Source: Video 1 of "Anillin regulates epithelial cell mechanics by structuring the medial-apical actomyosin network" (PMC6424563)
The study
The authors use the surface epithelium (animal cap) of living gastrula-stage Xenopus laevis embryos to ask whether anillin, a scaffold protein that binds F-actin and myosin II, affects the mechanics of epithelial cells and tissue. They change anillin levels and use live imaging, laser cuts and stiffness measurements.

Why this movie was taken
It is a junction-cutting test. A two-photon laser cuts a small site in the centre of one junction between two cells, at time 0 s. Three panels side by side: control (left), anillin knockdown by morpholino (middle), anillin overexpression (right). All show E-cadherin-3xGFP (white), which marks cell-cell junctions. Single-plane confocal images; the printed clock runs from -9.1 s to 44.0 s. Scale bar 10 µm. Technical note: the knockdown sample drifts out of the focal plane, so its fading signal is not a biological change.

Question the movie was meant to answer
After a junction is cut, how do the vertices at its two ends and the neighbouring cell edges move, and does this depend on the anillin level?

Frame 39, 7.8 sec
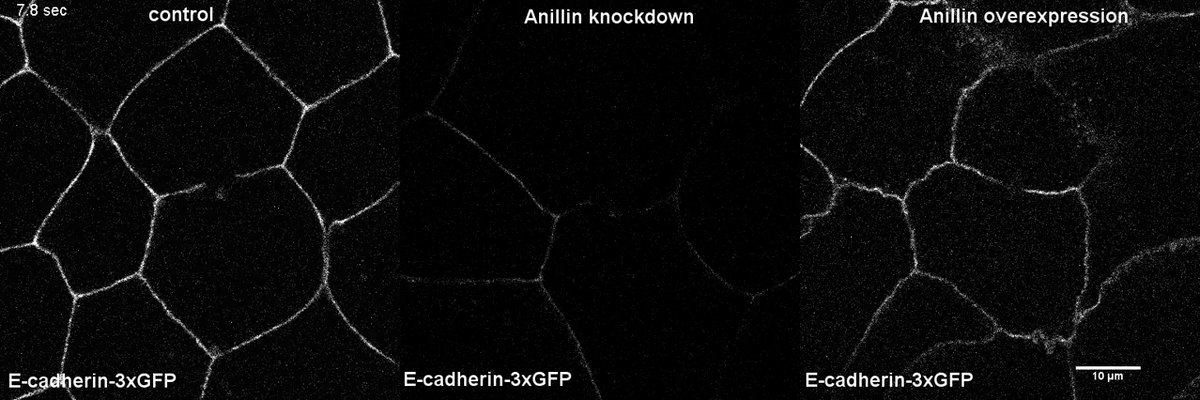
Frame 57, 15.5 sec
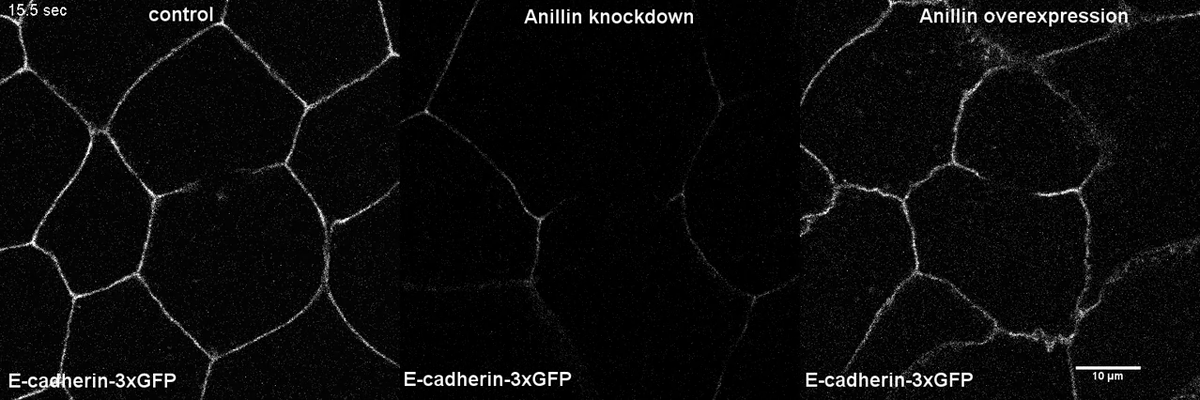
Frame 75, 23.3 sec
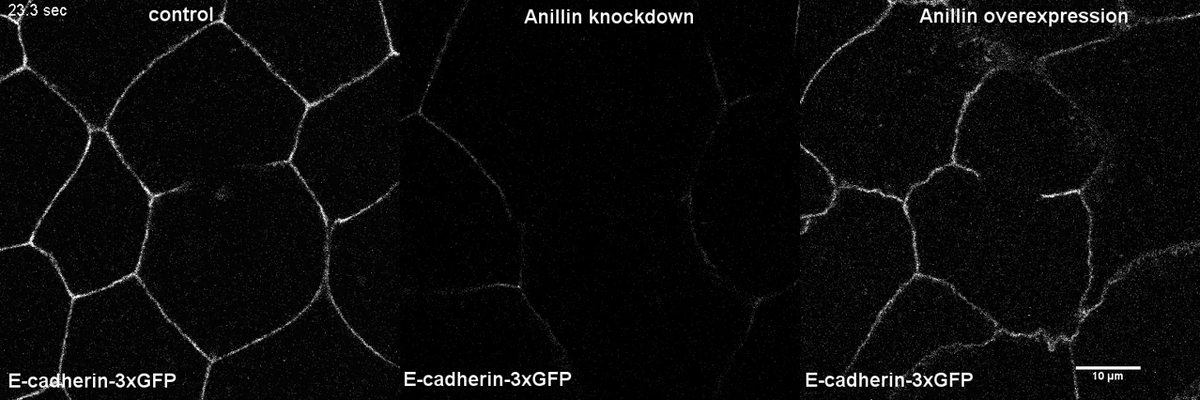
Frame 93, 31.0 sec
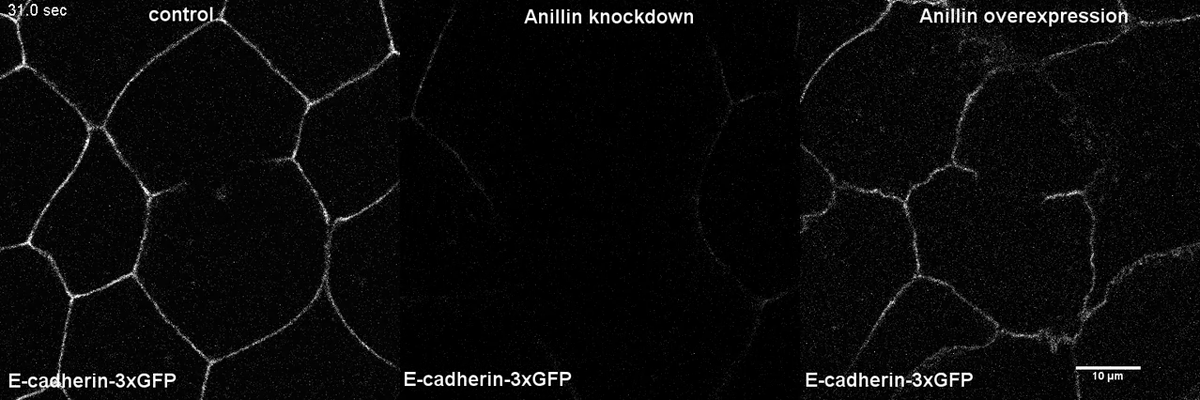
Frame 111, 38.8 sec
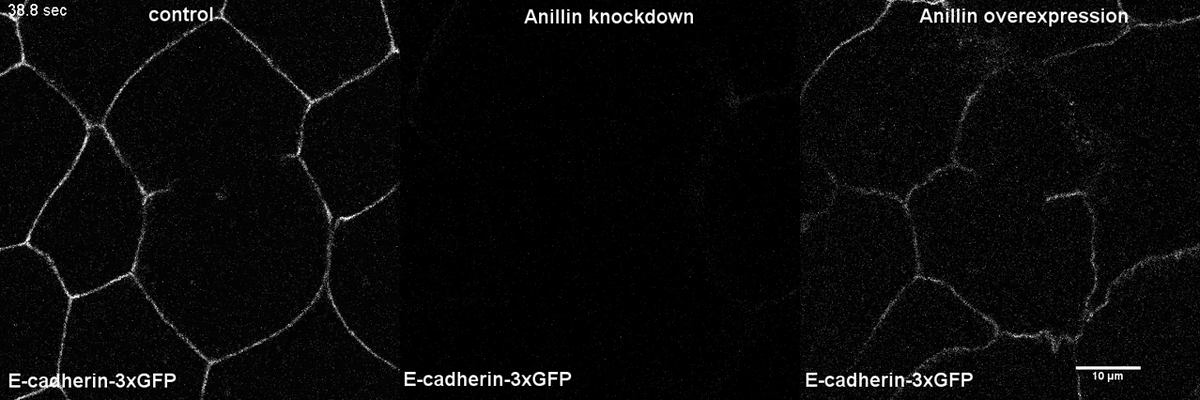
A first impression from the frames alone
Control recoil accelerates over 44 s. Seen: vertex separation grows by about 0.7 µm in the first 8 s but about 1.4 µm in the last 5 s, with no plateau. Established: a viscoelastic release after ablation usually slows down. Inference: either a wound-induced rise in contractility of neighbours or progressive failure of remaining cortex adds motion late, so late distances need not report tension that existed before the cut.

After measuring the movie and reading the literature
Cut cell junction opens faster over time
After a laser cuts one cell border in a frog embryo's skin, the two ends in the two control films drift apart slowly and later faster; what drives the late part, perhaps peeling of the border that is left, was not tested.

The cause is untested: there is no reporter or inhibitor here, and I could not align the paper's control traces to stub failure. What follows is a measured shape and a correlation.

When a taut cell border is cut, its ends usually spring apart and then slow down. In the Video 1 control they separate at about 0.10-0.13 µm/s for half a minute, then at 0.19 (31-39 s) and 0.32 µm/s (39-44 s), against pre-cut noise of 0.04 µm. A line with a break near 35 s fits best; a saturating curve collapses to a straight line (26). A second tracker agrees (43). The only other control junction cut, in Video 8, also runs steadily and then opens faster: 2 of 2 cuts, 4 of 4 ends (26, 35, 43).

Rechecking narrowed one claim. Vertices further out also quicken at 39-44 s, 10 of 11 in Video 1 and 9 of 10 in Video 8, by a median of 1.4 and 1.8 times (43). Drift or magnification does not explain the result, since in Video 1 the near ends move most, but the event is not purely local. None of the 21 moves towards the wound, which speaks mildly against contraction of the neighbours.

Peeling of the remaining contact is my first choice, at 0.45. E-cadherin stubs shorten at all four ends, the end with the shorter stub breaks first in both cuts, and Video 8 stubs split at 43-48 s as the ends move off (27, 35, 43). With jasplakinolide, one cut, the ends hold to 44-52 s and then open (35). Against it, the stub length at the break has no common value (2.9-5.2 µm), one Video 8 stub stays near 3 µm for 20 s before its end breaks, and the knockdown also speeds up although the paper finds splaying rare there (17, 35, 43). Contraction of neighbours, which has the right timing (37), and loss of the cut cells' own cortex both remain open.

The source paper already plots the shape. Its mean control curve bends upward to 18 s (22) and is S-shaped to 45 s, slowing in the last interval where Video 1 is fastest (20). So early acceleration is typical, but the absence of a final slowdown is not; this partly meets the reader's own refutation. It says that end motion followed adhesion loss for jasplakinolide and overexpression (15, 19, 25, 41). I found no comment on the control curve in the passages read.

What is left is a caution: late distances may mix prior tension with contact strength. Aligning the 47 control traces to each end's splay time, rather than to the cut, would test it.

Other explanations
(a) Wound-induced contraction of neighbours, 0.25. For: gastrula wounding sends an F-actin wave at 12-27 µm/s through neighbours, apical actin up about 30 s (PMC10918254); outer vertices quicken as well (43). Against: 0 of 21 outer vertices move towards the wound at 39-44 s (43), though simple outward expansion could mask this; the two ends start at different times. Untested: no RhoA, myosin or calcium reporter, no inhibitor; neighbour areas not measured. (b) Loss of the cut cells' own medial-apical cortex, so both spread under neighbour pull, 0.2. For: outward motion on most sides (31, 43); knockdown, which weakens that cortex in the paper (24), opens fast. Video 2 shows a growing dark gap (13), read by the paper as space between cells (16). Against: no cortex marker in either control. May act with peeling. (c) Drift, focus or magnification, <0.05. (d) Passive viscoelastic relaxation of an unchanging network, <0.05: saturating fit degenerates (26). Remainder: mixtures.

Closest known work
PMC6424563 (source, opened): plots the same upward-bending control curves and describes adhesion loss before end motion for jasplakinolide and overexpression; left as new is only a possible per-end link between stub loss and speed-up in controls. PMC10918254 (opened, keyword passages): wounding waves in gastrula Xenopus; same tissue, no recoil curve in the passages read. PMC12516192 (abstract only): wound lysate and ATP make neighbouring Xenopus epithelium contract. PMC5361196 (opened by keyword): Xenopus tension by FRET, no ablation recoil in the passages returned. Eight searches (28, 29, 30, 32, 33, 34, 39, 40) showed no paper on late acceleration of junction recoil; they cover titles and abstracts only.

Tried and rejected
First vertex fit let the left vertex slide; replaced (5). Seeds of some outer vertices in a check were wrong; redone (31, 43). 'No late speed-up of outer vertices' was rejected on recheck (43). 'Stub nearly gone at the break' was rejected (43). Video 8 vertex fits slide after about 42 s (14). Overexpression wall tracks go negative early and knockdown leaves focus, so neither gives a firm rate (35). Stub length is a threshold measure with a few bad readings (27, 43).

